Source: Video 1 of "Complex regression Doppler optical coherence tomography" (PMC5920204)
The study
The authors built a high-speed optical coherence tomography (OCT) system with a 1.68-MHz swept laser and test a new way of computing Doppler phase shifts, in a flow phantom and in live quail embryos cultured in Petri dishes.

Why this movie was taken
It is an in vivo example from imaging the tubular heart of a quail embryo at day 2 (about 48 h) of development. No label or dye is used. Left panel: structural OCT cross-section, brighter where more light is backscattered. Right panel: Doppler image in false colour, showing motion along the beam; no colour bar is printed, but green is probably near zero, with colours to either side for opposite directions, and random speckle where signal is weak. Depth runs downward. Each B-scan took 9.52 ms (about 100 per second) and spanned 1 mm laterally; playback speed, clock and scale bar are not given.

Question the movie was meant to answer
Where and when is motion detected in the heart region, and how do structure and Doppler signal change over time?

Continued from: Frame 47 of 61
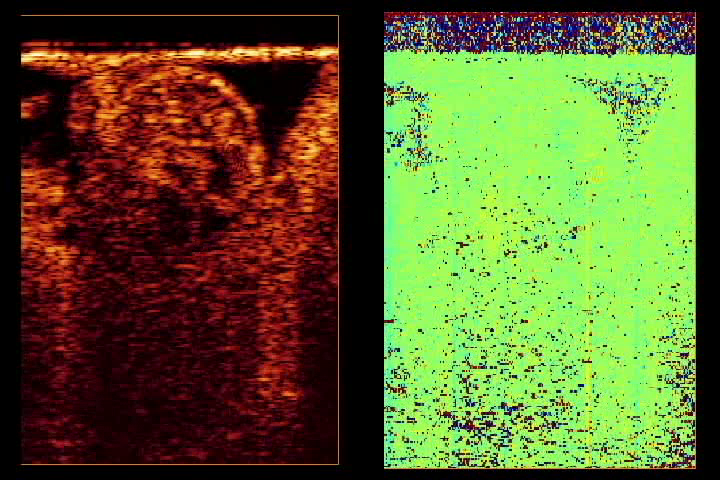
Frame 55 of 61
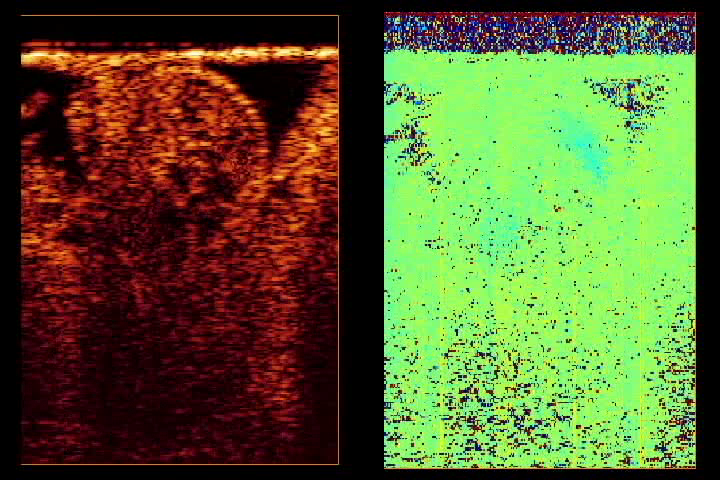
The heart tube pauses full of blood and then starts a third pulse. Through most of the interval coarse speckle packs the lumen, the wall stays rounded close beneath the membrane, and the deep compartment is almost silent. The flank blood shows only a weak shift opposite in sign to ejection, which fades before flow begins. The same shift came in the previous pause, so it is probably a regular part of late filling, such as slight recoil or final wall expansion.

Blood then starts down the flank: a faint shift strengthens quickly as fine streaks return, and a weaker patch of the same sign appears in the deep compartment. The wall beside the crest has not yet sunk and the lumen is wide, so contraction elsewhere in the loop probably starts this flow too.

This matches the pattern 27 frames earlier, or 26 without the repeated scan, so the rhythm looks steady. At one B-scan per frame, a beat would last about 0.25 s, or nearly 4 Hz. Avian embryonic hearts are reported at 0.5-1.5 Hz [PMC4173643], so successive frames are probably spaced more widely than single B-scans.

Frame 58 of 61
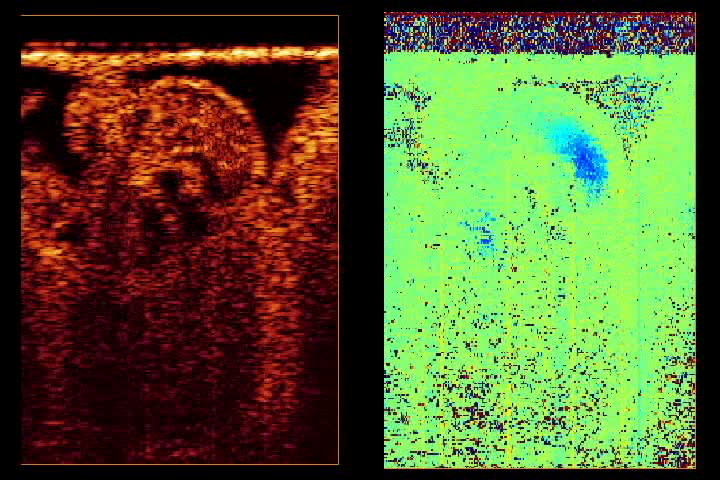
The heart tube repeats its early ejection pattern for a third time: blood surges briefly through the deep limb while flow down the flank builds for longer. The deep Doppler shift climbs quickly, peaks above that of the flank, then collapses to scattered traces as its fine streaks fade. The flank shift keeps strengthening with the same sign, and streaked blood speckle spreads along the inside of the wall. The pulse's recurrence about 27 frames after the last one makes it a regular part of the beat, and its collapse is as quick as in the second beat. It may be backflow cut short by closure upstream, but turning flow or loop motion remains possible.

The crest sinks from the membrane with faint shift, and dark spaces open beneath the core while the lumen stays wide. The wall is probably beginning to tense and move jelly, with contraction elsewhere still driving much of the flow.

The bright strand beneath the core is again visible beside the deep stream while it is still flowing. It therefore returns at the same phase of each beat and is more likely the limb's wall, a fold or a cushion than a closed lumen.

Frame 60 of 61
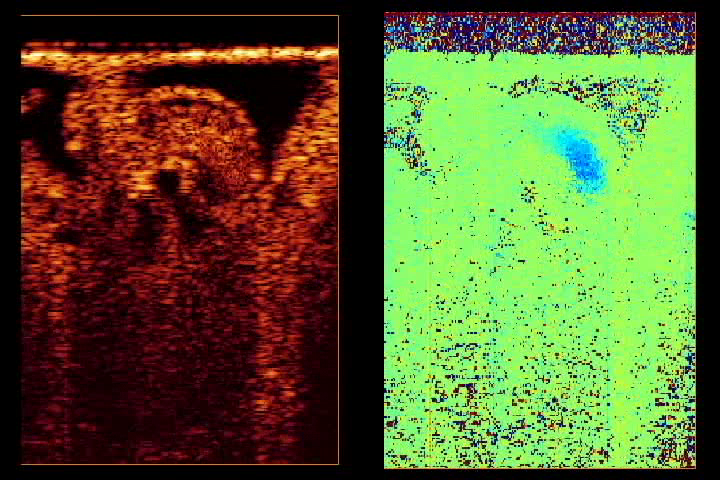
The deep limb has fallen silent and the flank segment is probably starting to squeeze, while the outflow has only just passed its peak. The last traces of deep Doppler shift disappear first. The flank shift then eases slightly but stays strong, without changing sign, and streaked blood speckle still fills much of the flank. Blood is therefore still leaving there at nearly full speed, though a turn across the beam could account for the small fall.

The crest sinks further with almost no Doppler shift, the fluid gap beside the flank widens, and a thin dark layer opens beneath the crest. Cardiac jelly is probably thickening inward as the myocardium contracts, as at this stage of both earlier beats, although the loop sinking through the section could contribute.

The strand beneath the core sharpens between dark spaces once deep flow has stopped. The limb's wall, a fold or a cushion all fit, and it may help close the deep limb. The lumen remains open, so closure in this beat is not yet shown.

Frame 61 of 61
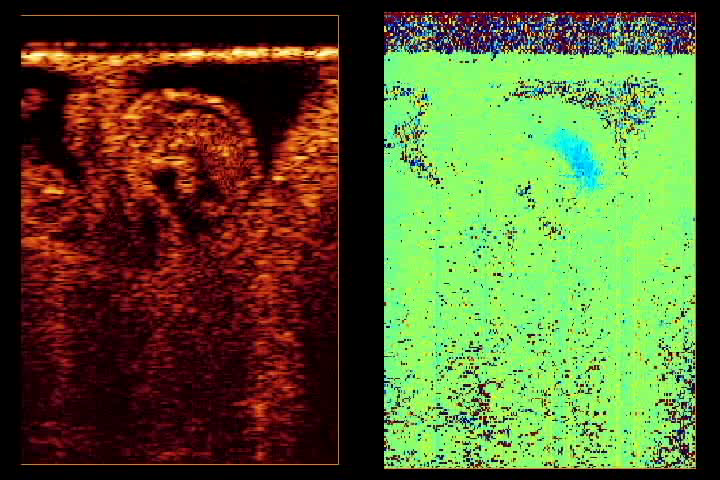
The flank segment is now squeezing more clearly as its outflow runs down, so the third beat enters the phase that ended in closure twice before. Within this one frame the flank Doppler shift weakens and narrows without changing sign, and the streaked blood speckle draws in from beneath the crest to a tighter band along the flank.

The dark layer under the crest lengthens into a crescent reaching onto the flank, and dark space grows on the band's inner side, beside and below the core. Myocardium is probably contracting and pushing cardiac jelly inward from both sides around the blood. Narrowing of the blood band together with its slowing favours real squeezing over blood merely turning across the beam, although the loop rolling through the section could still contribute.

The deep compartment stays silent, so refilling has not begun. The movie ends with the lumen still open, leaving the third closure and the direction of flow along the tube unshown.

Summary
The looping quail heart tube pumps without valves; in other avian embryos, myocardium squeezes cardiac jelly inward until the endocardium closes to a flat band [PMC6463132]. This movie shows two cycles and part of a third; the first is already under way at frame 1, and the others start about frames 28 and 55. Each beat starts with the segment full. Blood surges briefly through a deep limb, while flow along one flank lasts longer (frames 1-9, 28-37, 55-61). As flank flow falls, the crest sinks, dark layers, probably jelly, thicken and the lumen nearly closes (frames 11-14 and 37-40). Deep flow of the opposite sign then builds and fades, peaking at frames 13 and 40. Speckled blood refills the arch from its deep side, the jelly layers thin, and the tube pauses full (about frames 20-27 and 47-54). A beat takes about 27 frames, though frame 33 repeats frame 32. At one B-scan per frame this would be nearly 4 Hz, far above the 0.5-1.5 Hz reported for avian embryonic hearts [PMC4173643], so frames are probably more widely spaced. The third closure is not reached. Loop motion through the section may contribute to the shape changes.

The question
The movie answers partly. It clearly shows where and when axial motion is detected: a flank band of one sign (frames 1-9, 28-37, 55-61), and a deep site with a brief pulse of that sign (frames 1-5, 28-31, 55-58), then a longer opposite one (frames 10-19, 37-47). Frames 14, 32 and 44 show the contrast. Structure follows a repeatable order: full during early flow, narrowing as flow falls, closed as deep flow builds, then refilled while that flow fades. The wall itself gives little shift, but its faint sign while sinking and rising suggests that the flank stream and brief deep pulse run deeper, and the refilling stream runs toward the surface. True speed, direction along the tube and flow across the beam remain unknown, so backflow and inflow supply cannot be separated with certainty.

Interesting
1. Deep flow changes sign within every beat. The short pulse may be backflow toward the inflow, ended by closure upstream. It fades about two frames after its peak in the second and third beats but about four in the first, when the crest also sinks more slowly, so early ejection varied or frame spacing was uneven. I am confident of the sign change, but only moderately of backflow, because two loop parts may pass through one site. Gated 4D Doppler OCT, following both ends of the tube, would test this.

2. Flank blood starts to move while the local lumen is still wide, but the crest begins to sink only a frame or two later (frames 27-30 and 54-57). Contraction elsewhere probably starts the flow, and local squeezing soon adds to it. My confidence is low to moderate, because the lead is so short. Calcium or voltage imaging together with OCT at several sections could time the contraction wave against flow.

3. A dark-centred bright core persists when the tube is full, and a strand beneath it appears beside the deep stream during each ejection and sharpens as that stream stops. These may be an endocardial fold, local jelly thickening that helps block reflux, or simply the walls along the inner curve of the loop. My confidence is low. 3D OCT with matched histology would identify them; hyaluronidase, which degrades jelly, should weaken closure and increase any reflux.

